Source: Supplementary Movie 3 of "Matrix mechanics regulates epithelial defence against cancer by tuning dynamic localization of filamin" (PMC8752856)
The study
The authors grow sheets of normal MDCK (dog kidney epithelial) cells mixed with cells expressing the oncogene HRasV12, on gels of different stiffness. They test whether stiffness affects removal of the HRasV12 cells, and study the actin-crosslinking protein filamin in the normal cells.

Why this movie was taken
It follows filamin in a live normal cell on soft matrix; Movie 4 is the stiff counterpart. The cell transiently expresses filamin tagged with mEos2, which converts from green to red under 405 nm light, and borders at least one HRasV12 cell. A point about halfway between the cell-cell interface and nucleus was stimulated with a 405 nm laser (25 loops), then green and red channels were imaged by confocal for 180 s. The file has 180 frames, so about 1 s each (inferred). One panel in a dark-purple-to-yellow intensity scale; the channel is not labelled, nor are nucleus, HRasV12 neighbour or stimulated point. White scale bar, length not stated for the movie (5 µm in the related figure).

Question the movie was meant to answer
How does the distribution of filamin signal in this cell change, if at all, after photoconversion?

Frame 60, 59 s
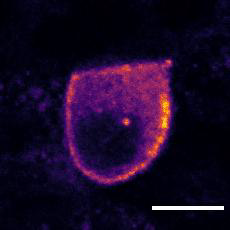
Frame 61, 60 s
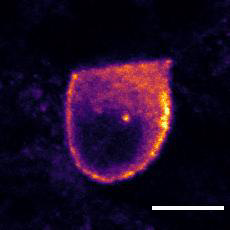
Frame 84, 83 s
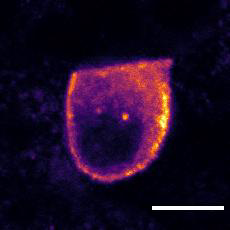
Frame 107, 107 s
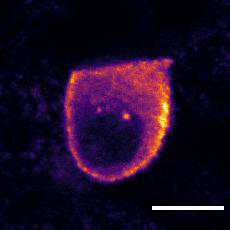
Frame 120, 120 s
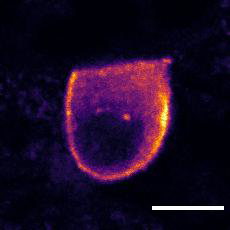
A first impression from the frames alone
Three equal 60-frame blocks: most of the filamin gain appears across the seams, not within them. Seen: signal jumps between frames 60 and 61 and again between 120 and 121, while faint neighbours do not rise. The focus and background texture change at the same points. The file therefore divides into three 60-frame blocks. Within each block the dense border stays roughly level or fades slightly, so a start-to-end comparison would mostly measure what happened off camera. Inference: the movie probably joins three acquisitions, with renewed 405 nm conversion and an unrecorded interval in which converted filamin could spread. If so, true elapsed time exceeds 180 s and the cortical gain is stepwise.

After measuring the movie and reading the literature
Filamin signal jumps where recordings were joined
In this one cell, a protein that seems to gather at the cell edge over three minutes actually jumps up at two moments where separate recordings were apparently joined, most likely because the laser that turns it red was fired again, and the edge facing the cancer-like neighbour dims in each minute between.

What could not be tested comes first: the movie has no green channel, timestamps or laser record, so renewed conversion in this cell is inferred.

Filamin crosslinks actin. The paper argues that on soft gel it moves to the border with a cancer-like neighbour, and this movie is its live example: filamin is turned red at one point and followed.

The observation holds. Two of 179 frame pairs stand out, 60→61 and 120→121. The rim rises 24% and 20% there while background and neighbours hold or fall. Its net gain of 24 display levels is +40 at the seams and -16 within blocks. The edge facing the HRasV12 cell dims in 3 of 3 blocks. The left border departs from 'level or fading': it brightens in two blocks and gains share in three.

The cause shows best in the stiff counterpart. A dark spot present at frame 1 refills, is suddenly back at frame 61 inside a local gain that fades with distance, and does not return at 121. That fits a second laser hit that bleached its centre. The soft cell shows no such spot. Its first step is graded, x1.44 to x1.11; its second is nearly flat. Edges become sharper at both, so refocusing contributes. I put renewed conversion at about 0.9 and 0.75.

The paper largely says this: 'repeated cycles of photoconversion', two laser bolts, and kymographs with two steps on soft and one on stiff. It is hard to see from the Methods and movie descriptions, which read as one stimulation and 180 s. Asked about the sudden rise, the authors cited time lag; that alone does not fit the smooth frames between.

What is left is a narrow limit. In this one soft cell, none of three recorded minutes shows net build-up along the whole HRasV12-facing edge. Several things weaken it. Fading could hide arrival. Share in the thinnest band rises in one block, and in the upper-left stretch in two. Separate FRAP in the paper shows exchange over tens of seconds, so real arrival during an unrecorded interval is possible. The limit does not extend to the stiff cell: its interface also steps up at the seam and fades within blocks, but its nuclear rim rises on camera in the first block. Whether the seams favour the interface over other borders depends on the region drawn, so I claim nothing there.

Raw timestamps, the green channel and an unstimulated imaging control would settle it.

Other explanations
1. Focus shift alone. For: texture and edge width change at 2 of 2 soft seams. Against: pre-seam images cannot be made from post-seam ones by shift and blur alone, the fit also needs a scale of 0.71-0.78 (this tests in-plane blur, not a change of z plane); seam-60 gain is graded; the stiff seam has a new laser mark; the paper says repeated conversion. Sole cause: about 0.06 at seam 60, 0.2 at seam 120. As a contributor: likely.
2. Detector gain, laser power or display rescaling. Against: neighbours and background x0.92-0.99, and gain varies x1.09-1.41 by region. About 0.02.
3. Sparse sampling, as the authors told reviewer 3. For: lost time at the seams is plausible. Against: the other 177 pairs are smooth and the stiff dark spot returns. As a full explanation about 0.03.
4. Rapid recruitment during unbroken imaging. Against: exact coincidence with frames 60/120 and background change. Under 0.01.

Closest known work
Nearest: PMC8752856 (source; passages and figure opened). Same movie; says repeated conversion and plots the steps. Left over: only the split of the gain into seam and within-block parts, and the two-against-one step count stated as such.
PMC4585026 (passages opened): two successive Dendra2 conversions of a spine; suggests repeated conversion to follow transport. It measures red loss after each pulse; no filamin, no joined blocks.
PMC5910415 (passages opened): diffusion during bleaching and delay before imaging distort mobility estimates. Same general caveat, other system.
PMC2838829 (passages opened): mEos2/Dendra2 conversion over 5-10 s, pools mixing over minutes; reports no conversion outside the target.
PMC3411599 (abstract only): filamin A-EGFP; not photoconversion.

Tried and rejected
Dark stimulation point in the soft movie: none clear above control, though the method finds the stiff one. Gap length from drift: seam shifts (up to 1 px) are no larger than within-block drift. Dot tracking after frame 120: jumps between objects. Stiff refill half-times (8.6 and 25 s) as mobilities: the blocks disagree and the surround fades. Interface-specific gain at the seams: top share rises +9.7 and +11.9% by wide box, but the edge-tracked band gives -0.8 and -2 points and thin bands -8 and -7%; unresolved, not claimed. The fixed threshold in checks lets the band move outward as the cell brightens, which lowers its seam ratios (inference). Bleaching correction: no unstimulated control, so only shares were used.

